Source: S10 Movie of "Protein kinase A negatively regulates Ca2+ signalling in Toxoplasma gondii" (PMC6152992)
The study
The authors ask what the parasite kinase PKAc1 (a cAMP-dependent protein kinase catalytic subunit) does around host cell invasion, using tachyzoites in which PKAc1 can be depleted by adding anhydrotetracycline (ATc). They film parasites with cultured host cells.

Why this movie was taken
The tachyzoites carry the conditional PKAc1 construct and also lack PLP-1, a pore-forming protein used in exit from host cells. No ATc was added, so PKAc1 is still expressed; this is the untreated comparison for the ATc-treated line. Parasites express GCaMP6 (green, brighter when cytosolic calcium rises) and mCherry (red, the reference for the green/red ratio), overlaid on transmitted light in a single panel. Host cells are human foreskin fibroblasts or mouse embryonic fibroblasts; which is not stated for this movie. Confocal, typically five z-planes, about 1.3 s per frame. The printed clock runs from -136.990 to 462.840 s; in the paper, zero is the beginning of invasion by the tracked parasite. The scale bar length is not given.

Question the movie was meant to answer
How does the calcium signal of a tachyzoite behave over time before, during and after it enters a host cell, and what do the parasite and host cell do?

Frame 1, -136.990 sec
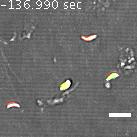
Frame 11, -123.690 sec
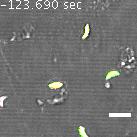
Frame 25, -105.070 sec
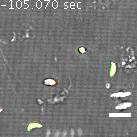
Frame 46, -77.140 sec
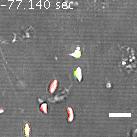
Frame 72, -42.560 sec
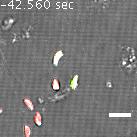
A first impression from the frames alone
Three high-calcium episodes without entry, with roughly evenly spaced declines and then no clear fourth. Seen: the central parasite is already GCaMP6-dominant at the start and loses that by about -105 s. It is bright again from about -39 s until it fades between about 22 and 50 s, then bright again from about 112 s until it fades at 156-174 s. That makes three high episodes, one more than the two rises in the notes, with declines roughly 130-150 s apart. The later episodes accompany swinging or rearing; it then rests without another clear rise. Inference: this could be a slow excitable cycle of store release and refill that stops or changes as the parasite stays beside the strand, so calcium decline need not be triggered by entry. Three events are too few to claim a period.

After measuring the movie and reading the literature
Outside parasite repeats calcium surges, then goes quiet
A Toxoplasma parasite that is not seen to enter a cell switches its calcium signal on three times and then stays quiet for about four minutes, which fits the calcium oscillations already described for moving parasites outside cells.

What could not be tested comes first. There is no calcium-store reporter and no raw fluorescence, and this parasite gives only two intervals, so a release and refill cycle, a true period and a PKAc1 effect are all untested.

What is seen: one tachyzoite of 8 tracked in this movie stays beside a strand, is not seen to enter a cell, and has three high-calcium episodes. With the transmitted light subtracted, its green/red ratio is about 1.1-1.25 in the episodes and 0.01-0.04 between and after them. Falls are centred at -112, 28 and 158 s, rises at -33 and 113 s. No fourth rise appears up to about 410 s, after which overlap with an invaded neighbour makes tracking unsafe. The first reader's times and spacing hold.

It is not a tilt or display effect. The parasite is red in some end-on frames and green in some flat ones, and neighbours fall at other times. Saturation is heavy and tilt does alter the ratio within episodes, so amplitudes should not be compared.

This parasite moves at 0.37-0.70 px/s in its episodes and 0.14-0.19 in the gaps, slowing to 0.06 at the end. That fits calcium accompanying movement, but two other tracks showed no speed difference, so the link is not general here.

Repeats occur elsewhere: 4 of 12 tracks in S8 (two checked by eye) and 1 non-entering track of 8 in S9, but none of 20 tracks in S7, S11 and S12. A fixed threshold found none in S8, so the count depends on display scaling. Intervals between falls range from 72 to 162 s over all tracks, which speaks against a preferred spacing.

In the source paper, Fig 6 and S9 Fig plot only invaders from time zero, and untreated invaders in S7 Fig fall once. S8 Fig does plot ATc-treated parasites with repeated peaks after egress, one with four. The general behaviour is therefore partly in the paper, though not for an untreated bystander.

The literature already reports it. PMC12611264 credits calcium oscillations in motile tachyzoites to papers of 2003 and 2015, and PMC8683080 shows similar fluctuations in gliding bradyzoites. I could not open the two original papers.

The observation is sound and the biology ordinary. That calcium can fall without entry is shown in this cell; the cycle is inference. Raw ratios from many non-entering parasites, with intervals tested against random timing, would settle the remaining question.

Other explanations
1. Tilt or focus artefact: about 3%. For: tilt modulates the ratio within high phases. Against: red end-on frames, green flat frames.
2. Identity swap: about 2%. For: neighbours pass close. Against: continuous track, neighbours separately visible.
3. Global display, illumination or medium change: below 1%. Against: neighbours change at other times.
4. Each episode accompanies a failed attempt at entry: about 20%, compatible with the main explanation. For: it stays at one spot and rears. Against: no constriction or partial entry visible at this resolution.
5. Random bursts rather than a timed cycle: favoured over a fixed period. Intervals between falls in other tracks are about 94 and 121 s (S8, eye-checked), 132 s (S9), and 72 and 162 s in the insecure tracks, against 130-140 s here.
6. Loss of fitness explaining the silence: about 20%; no viability measure.

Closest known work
Nearest opened: PMC12611264 states that calcium oscillations were observed in motile tachyzoites with dyes (Lovett and Sibley 2003) and genetically encoded indicators (Borges-Pereira 2015). Same phenomenon; duration, spacing and cessation not given in the passages read.
PMC8683080 (opened): GCaMP6f fluctuations in gliding extracellular bradyzoites, said to resemble gliding tachyzoites. Other stage.
PMC4850295 (opened): compound Enh1 gives multiple asynchronous fluxes over minutes, said to be similar in extracellular parasites. Drug-induced.
PMC6563121 (opened): secretion, no single-cell oscillation found.
PMC6168857 (abstract only): microneme secretion regulated by calcium oscillations.
The 2003 and 2015 primary papers were not found by search and not opened. Left as new: at most the duration and spacing in this one untreated parasite.

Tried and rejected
Tilt, saturation, identity swap and global display change. Fourth rise: none with the measure that finds the first three; in the late window the unfiltered-by-quality second tracker was lost at frame 412. Fixed threshold across movies rejected because it missed the visible S8 repeats (0 of 12); replaced by a per-movie threshold. A general calcium-speed link: rejected. A fixed period: not supported. Comparison with ATc: too few non-entering parasites, different scaling. One late printed value, green maximum 2.2, also argues against a missed fourth rise (high phases 20-34).

